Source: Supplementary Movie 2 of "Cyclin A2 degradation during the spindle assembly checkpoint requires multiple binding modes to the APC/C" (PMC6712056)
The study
The authors ask which short sequences in human cyclin A2 allow the ubiquitin ligase APC/C to recognise it, using biochemistry, cryo-EM and live imaging of cells expressing tagged cyclin A2 variants.

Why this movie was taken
It follows one mutant, ΔD2, in which a short sequence in the N-terminal part of cyclin A2 that the authors call D2 is mutated; a companion movie shows the wild-type protein. The cells are human HEK293 FlpIn-TRex cells with doxycycline-induced eGFP-cyclin A2 ΔD2, released from a thymidine block and going through unperturbed mitosis (no spindle drug). Green is eGFP-cyclin A2 ΔD2; magenta is DNA (SiR-DNA); grey is bright field. It is a single merged panel from a confocal microscope (40x water lens). The printed clock is hh:mm, from -00:15 to 00:45 over 21 frames, so about 3 min per frame; time zero is probably nuclear envelope breakdown, but this is not stated for the movie. No scale bar is visible in the frames supplied.

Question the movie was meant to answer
How does the level of this cyclin A2 mutant behave over time relative to the stages of mitosis?

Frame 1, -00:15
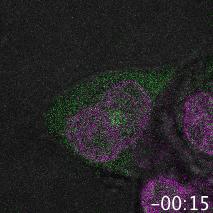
Cyclin A2 activates CDK1 and CDK2, helping the cell finish S phase and G2 and enter mitosis, and the ubiquitin ligase APC/C then marks it for destruction by the proteasome. In other human cells, wild-type cyclin A2 starts to disappear around nuclear envelope breakdown, while the spindle checkpoint still protects cyclin B1 and securin. This early loss depends on how cyclin A2 engages Cdc20 and the APC/C. The mutant tests whether D2 contributes: if it does, eGFP-cyclin A2 ΔD2 should persist later into mitosis. Because its synthesis is induced by doxycycline, its level reflects production as well as destruction.

The central cell is still before nuclear envelope breakdown, probably in late G2 or very early prophase. Its lobed nucleus keeps a continuous outline, SiR-DNA lines the rim and scattered internal patches rather than separate condensed chromosomes, and the cell remains spread and angular, not rounded. The cyclin is present at about the same level in nucleus and cytoplasm; the nucleus only looks poorer in cyclin because the DNA stain is merged over it. This fits other human cells, where cyclin A2 is confined to the nucleus in S phase and occupies both compartments from the S/G2 border (PMC7812317), and the companion wild-type cells look the same. A brighter, DNA-poor patch by the nucleus could be a nucleolus or a fold of cytoplasm. One neighbour carries less cyclin and another very little, perhaps from uneven induction or a different cell-cycle stage. One frame cannot show whether the level is changing.

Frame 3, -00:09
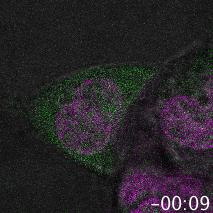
The cell is still preparing for mitosis, with its nuclear envelope apparently intact: the chromatin keeps one smooth-edged, lobed territory and the cell stays angular, so mitotic rounding has not clearly begun. eGFP-cyclin A2 ΔD2 remains about equally abundant in nucleus and cytoplasm, so its distribution cannot report whether the envelope is open. The chromatin may be starting to condense, because SiR-DNA now lies in somewhat coarser clumps and the rim is less continuous. No separate chromosomes are resolved, and a shifted optical section through this lobed nucleus could look similar.

The cyclin shows no clear loss over these six minutes. That is expected before envelope breakdown, when APC/C-Cdc20 is thought to be largely inactive, so it does not yet test D2. Ongoing synthesis could also mask slow turnover.

The cyclin-rich patch is unlikely to be a nucleolus, since it reaches the nuclear edge at -00:12 and remains in a cleft beside it. It stays brighter than the rest of the cytoplasm, so it is probably more than a simple fold: perhaps the region around a centrosome, though nothing here labels one.

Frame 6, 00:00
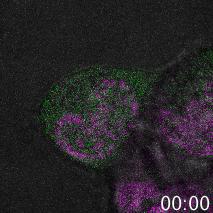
The cell commits to mitosis in this interval, and its nuclear envelope has probably just broken down, supporting the reading of time zero. Condensation came first: by -00:03 SiR-DNA had resolved into short, thread-like clumps inside a still compact nucleus. At 00:00 the chromatin has opened into separate clumps, only partly tracing the old nuclear edge, with a wide DNA-free bay between two lobes. The loss of a closed nuclear outline is the evidence for breakdown here; eGFP-cyclin A2 ΔD2 was already as abundant inside the nucleus as outside, so finding it among the chromosomes proves no mixing.

The cell is also rounding: its pointed end had pulled in by -00:03 and its lower corner by 00:00, probably through loss of adhesion and rising cortical tension driven by mitotic kinases. The bay in the chromatin may mark where a centrosome and its microtubules press in. The cyclin-bright patch lay in the nuclear cleft beforehand and now lies close to the bay, which would fit, but no spindle label shows this.

The cytoplasmic cyclin looks slightly dimmer, while the cyclin among the chromosomes does not, so there is no net loss that rounding or a focus shift could not explain. The test of D2 starts here.

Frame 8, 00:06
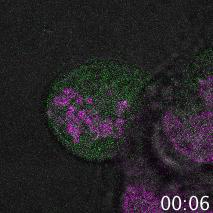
The cell is now in prometaphase, and its chromosomes are leaving the layout they inherited from the nucleus. At 00:03 they still lay in a loop along the old nuclear edge, around a cyclin-rich centre. By 00:06 that loop is no longer visible: SiR-DNA marks denser, thicker clumps in an uneven, curved band, with cytoplasm on both sides and at least one clump apart from the rest. Such rapid rearrangement is hard to reconcile with a closed nucleus and probably reflects microtubules capturing kinetochores and motors pulling chromosomes together, though the spindle is unlabelled. The chromosomes are not aligned, so this is not metaphase. The cell has also become nearly round.

eGFP-cyclin A2 ΔD2 persists on both sides of the chromosomes, evenly spread and with no measurable fall between 00:03 and 00:06. The companion wild-type cells also still hold most of their cyclin at this clock time, so persistence at six minutes does not yet show stabilisation.

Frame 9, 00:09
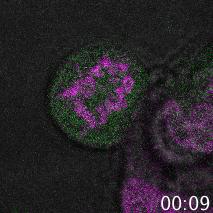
The cell remains in prometaphase, with its chromosomes now gathered into a ring around a chromosome-poor centre that still contains cyclin. In other human cells, early prometaphase chromosomes often form such a ring around the growing spindle, because microtubules occupy the middle and kinetochores attach along their sides (the prometaphase rosette, PMC5832872). That probably explains this layout, with the spindle seen partly end-on, though it is unlabelled. SiR-DNA marks thick, rod-like segments with gaps between them, so the chromosomes are well condensed but not yet gathered into a compact metaphase plate. The curved band at 00:06 may have been part of the same ring, cut by the section.

eGFP-cyclin A2 ΔD2 still fills the cytoplasm and the ring's centre, with no drop since 00:06. In the two companion wild-type cells the cyclin has already begun to fall by this clock time, by roughly a tenth and a quarter, so the mutant may be starting to lag, but the difference is small against the noise.

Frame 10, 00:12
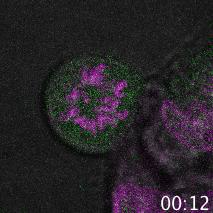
The cell is still in prometaphase, and its chromosomes keep the ring layout while continuing to rearrange within it. SiR-DNA now marks more separate rods and clumps, some on one side reaching toward the chromosome-poor centre. Kinetochores may be exchanging their early attachments along the sides of microtubules for attachments to microtubule ends, drawing chromosomes onto the spindle one by one, but a small change of section could also open such gaps. The ring's persistence favours a real arrangement around the spindle over a chance section.

No metaphase plate has formed, so some kinetochores probably still signal to the spindle checkpoint. In other human cells, wild-type cyclin A2 is already falling at this stage, because the APC/C can engage it despite the checkpoint (PMC5717348). Here eGFP-cyclin A2 ΔD2 remains in the cytoplasm and ring centre with no clear loss since 00:06, whereas the two companion wild-type cells have lost close to half of theirs by this clock time. This is the clearest sign so far that losing D2 slows early destruction, though it rests on one mutant cell, and partial degradation offset by continued synthesis is not excluded.

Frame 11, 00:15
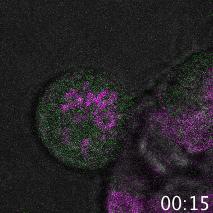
The cell remains in prometaphase, but the open ring has given way to a lopsided arrangement. Most chromosomes now form a band of short rods across one half of the cell, with a small loop beside it, while a single rod and fainter pieces lie on the opposite side. This may be congression under way, with kinetochore motors and growing microtubules gathering chromosomes toward a forming plate while a few, probably polar, chromosomes lag. However, the whole cell has also shifted, so the spindle may have tilted or the section may cut it at another level. The band is loose, so I would not call it metaphase. Outlying chromosomes, if unattached, would keep the spindle checkpoint active.

eGFP-cyclin A2 ΔD2 still fills the cytoplasm, including the space between band and stragglers, but is about a quarter dimmer than at 00:12 while the neighbouring cell is unchanged. That could be the start of destruction, though one frame after such a shift cannot establish it. The mutant keeps about three quarters of its signal at 15 minutes, when the companion wild-type cells are already below half.

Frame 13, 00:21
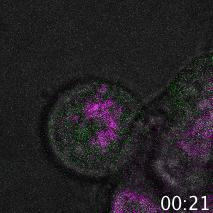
The cell is in late prometaphase or near metaphase and is destroying cyclin A2 ΔD2 as its chromosomes align. The eGFP signal falls to about half of its 00:12 level at 00:18 and to about a third at 00:21, confirming the hint at 00:15. The neighbouring cell keeps its signal, and in a companion movie a mutant altered in more of the recognition sequences keeps its cyclin for over an hour, so bleaching or focus drift does not explain the loss. APC/C-Cdc20 is the likely agent, so losing D2 does not block recognition. The companion wild-type cells reached half at about 00:13, against about 00:18 here: a lag of roughly five minutes, in single cells.

The chromosomes gathered from loose rods into an arc by 00:18, then a thicker C-shaped mass by 00:21, as congression would produce. One chromosome still lies beyond the arc and a small piece sits on its concave side, so the plate looks incomplete and the checkpoint may still be active, though an obliquely cut plate could look similar.

Remaining cyclin is most evident inside the concavity. It may associate with a spindle pole there, or this may be soluble protein in an organelle-poor spindle region.

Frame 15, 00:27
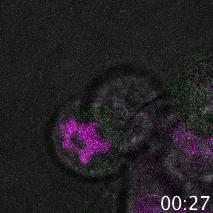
The cell has probably passed through anaphase and is starting cytokinesis. At 00:24 it was still one round cell with its chromosomes as separate clumps in a broad disc, perhaps a plate tilted toward the viewer. By 00:27 it has two lobes with a deep indentation between them, as an actomyosin furrow would produce. SiR-DNA marks one dense, star-shaped mass with a central hole in one lobe, like a sister set viewed along the spindle axis. The other lobe shows no clear DNA and carries a wide out-of-focus fringe, so it probably sits at another height with its set out of section; a neighbour moving alongside is less likely. Separase must therefore have cut cohesin around or just after 00:24.

Most of the cyclin had gone before this division: only about a fifth of the 00:12 signal remained at 00:24, while the cell was still round. The decline began while some chromosomes appeared far from the forming plate, so it probably started before the spindle checkpoint was satisfied, although checkpoint release could have hastened its later part.

The cyclin is now close to background, with faint traces near the DNA and between the lobes, while the neighbour keeps its signal. Destruction of this mutant is delayed, not blocked.

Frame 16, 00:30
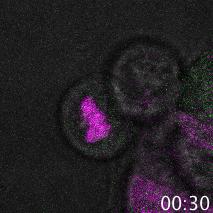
The cell is most likely completing cytokinesis, with its actomyosin ring having constricted the connection between two daughters. The two lobes have each rounded up as separate bodies. The dark band between them is not a sure gap, because the same bright-field fringe surrounds the whole of the other daughter, which probably lies at a different height; a thin bridge could persist. In the labelled daughter, SiR-DNA has changed from an open, star-shaped ring to a dense bar without a hole, lying roughly across the line joining the daughters. Telophase compaction of the chromosomes probably contributes, but the set may also have turned from face-on to edge-on.

The other daughter now shows a faint SiR-DNA patch, giving modest support to a sister set mostly out of section. Because that patch is weak, and a bar in a round cell can resemble a metaphase plate, the division is not yet proven.

eGFP-cyclin A2 ΔD2 stays near background while the neighbour keeps its signal. Degradation therefore probably still outpaces synthesis, as expected if APC/C remains active at mitotic exit, probably passing from Cdc20 to Cdh1.

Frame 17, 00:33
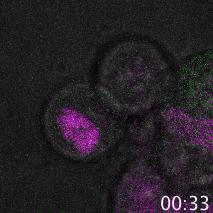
The chromosomes in the labelled daughter are probably merging into a telophase nucleus. SiR-DNA has changed from a dense, angular bar to a broader, smoother oval with weaker signal per area, as expected when mitotic phosphorylations are reversed, a nuclear envelope forms around the chromosomes and chromatin starts to loosen. A small hole remains near the middle, probably a remnant of the earlier ring, so the set may simply have tilted back toward face-on, which would also spread and dim it. The DNA now sits toward the side of the daughter facing away from its presumed sister, as a segregated set should. This makes a metaphase plate less likely.

The other daughter still shows only faint, diffuse SiR-DNA, so its set remains unconfirmed. The two cells still adjoin or partly overlap, with the other daughter's fringe between them.

eGFP-cyclin A2 ΔD2 stays near background, with none gathering in the new nucleus while the neighbour keeps its signal, so degradation probably still outpaces synthesis.

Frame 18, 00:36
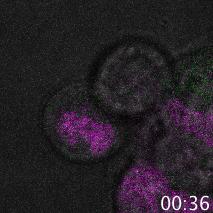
The labelled daughter is probably in late telophase, with its chromatin loosening inside a re-forming nucleus. SiR-DNA has gone from a dense oval to a broader, patchier, lobed mass with weaker signal per area and a deep notch facing away from the presumed sister. In other human cells, young nuclei often keep such a notch or hole where spindle microtubules and the centrosome lay, so this may be the earlier ring reopening. However, a neighbouring nucleus has become much more distinct, so the optical section has probably moved, and some of the change in shape and dimming could come from that.

The DNA no longer sits mainly on the side away from the other daughter, so the position argument in my 00:33 note is weaker. That other cell still shows no clear nucleus, leaving its sister identity unconfirmed.

eGFP-cyclin A2 ΔD2 remains near background in both cells, with no nuclear build-up, so the mutant shows no recovery at mitotic exit.

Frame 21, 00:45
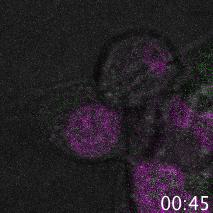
The labelled daughter has probably entered early G1, its nucleus rounding and expanding as import through new nuclear pores swells it and chromatin decondenses. The notch was gone by 00:39, leaving an oval that is nearly round by 00:45, with weaker, more even SiR-DNA signal and a few denser patches. The DNA area in section has about doubled since 00:30. Sectioning may contribute, but the steady progression favours real growth. The cell's edge is also less sharply rounded, perhaps as it begins to flatten and re-adhere.

The other daughter now shows a distinct SiR-DNA patch, faint at 00:42 and clearer at 00:45, on the side away from its presumed sister. This best fits a sister nucleus grazed by the section and strengthens the case for division, though an overlapping neighbour is possible.

eGFP-cyclin A2 ΔD2 has not convincingly recovered, consistent with APC/C-Cdh1 activity in G1. The mutant thus held its level to about 00:12, fell mainly from 00:12 to 00:24 with half gone by about 00:18, and stayed low. The two companion wild-type cells began falling at about 00:06 to 00:09 and were half gone by about 00:13, so this mutant cell's destruction ran roughly five minutes late.

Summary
Cyclin A2 switches on CDKs to drive S phase, G2 and mitotic entry, and APC/C then marks it for proteasomal destruction. From -00:15 to about -00:03 the cell was condensing its chromatin inside a closed nuclear outline, with eGFP-cyclin A2 ΔD2 about equally abundant in nucleus and cytoplasm. The envelope probably broke down around 00:00, when the chromatin lost that outline and the cell rounded. Through 00:12 the chromosomes rearranged into a loose ring, probably around the unlabelled spindle, and the cyclin persisted without clear loss. From 00:15 to 00:21 the chromosomes gathered into an arc, possibly an obliquely cut plate, as the cyclin fell to about a third; about a fifth remained at 00:24, in a still round cell. By 00:27 the cell was probably past anaphase and furrowing, with the cyclin near background. One daughter compacted its chromosomes at 00:30, then rebuilt a round, expanding nucleus by 00:45, when a probable sister nucleus also appeared. The cyclin did not convincingly recover, consistent with continued APC/C activity in early G1.

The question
Largely answered for this cell. The mutant cyclin stayed high through envelope breakdown and early prometaphase (00:00 to 00:12), fell mainly between 00:12 and 00:24, reached half at about 00:18, and was near background from 00:27. The neighbouring cell kept its signal, so bleaching does not explain the fall. In the two companion wild-type movies the cyclin starts to fall at about 00:06 to 00:09 and is half gone by about 00:13, as expected for a protein the APC/C recognises despite the checkpoint. Losing D2 therefore delayed destruction by roughly five minutes in this cell but did not block it, whereas the companion Δall mutant stays high past an hour. The limits are one mutant and two wild-type cells, one optical section, three-minute frames, and a clock zero assigned from the images. Continued synthesis and rounding blur the exact onset, and no clear metaphase plate or anaphase times the loss against the checkpoint.

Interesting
First, before envelope breakdown the cyclin is as abundant in the nucleus as in the cytoplasm, although cyclin A2 is confined to the nucleus in S phase in other human cells and enters the cytoplasm from the S/G2 border (PMC7812317). The wild-type companions look the same, so D2 loss probably does not change localisation, and the later destruction is unlikely to come from keeping the cyclin in a different compartment. Confidence is fairly high. Imaging both from S phase at matched levels would test it.

Second, the cell was furrowing by 00:27, while the two wild-type cells first showed two lobes at about 00:30 and 00:36, so a five-minute lag in cyclin loss did not visibly prolong mitosis. Cyclin A-CDK1 is known to destabilise kinetochore-microtubule attachments (PMC5706962), so persistence might slow their stabilisation without much extending mitosis. I am fairly sure of the timing in these cells, unsure of the consequence. Photoactivated kinetochore microtubules and scored segregation errors would test it.

Third, residual cyclin was most evident inside the chromosome arc at 00:21. It could reflect a spindle or pole pool degraded later, or merely soluble protein between organelles. Confidence is low, because similar bright spots arise from noise. Tubulin and centrosome labels with three-dimensional imaging and photobleaching would test it.

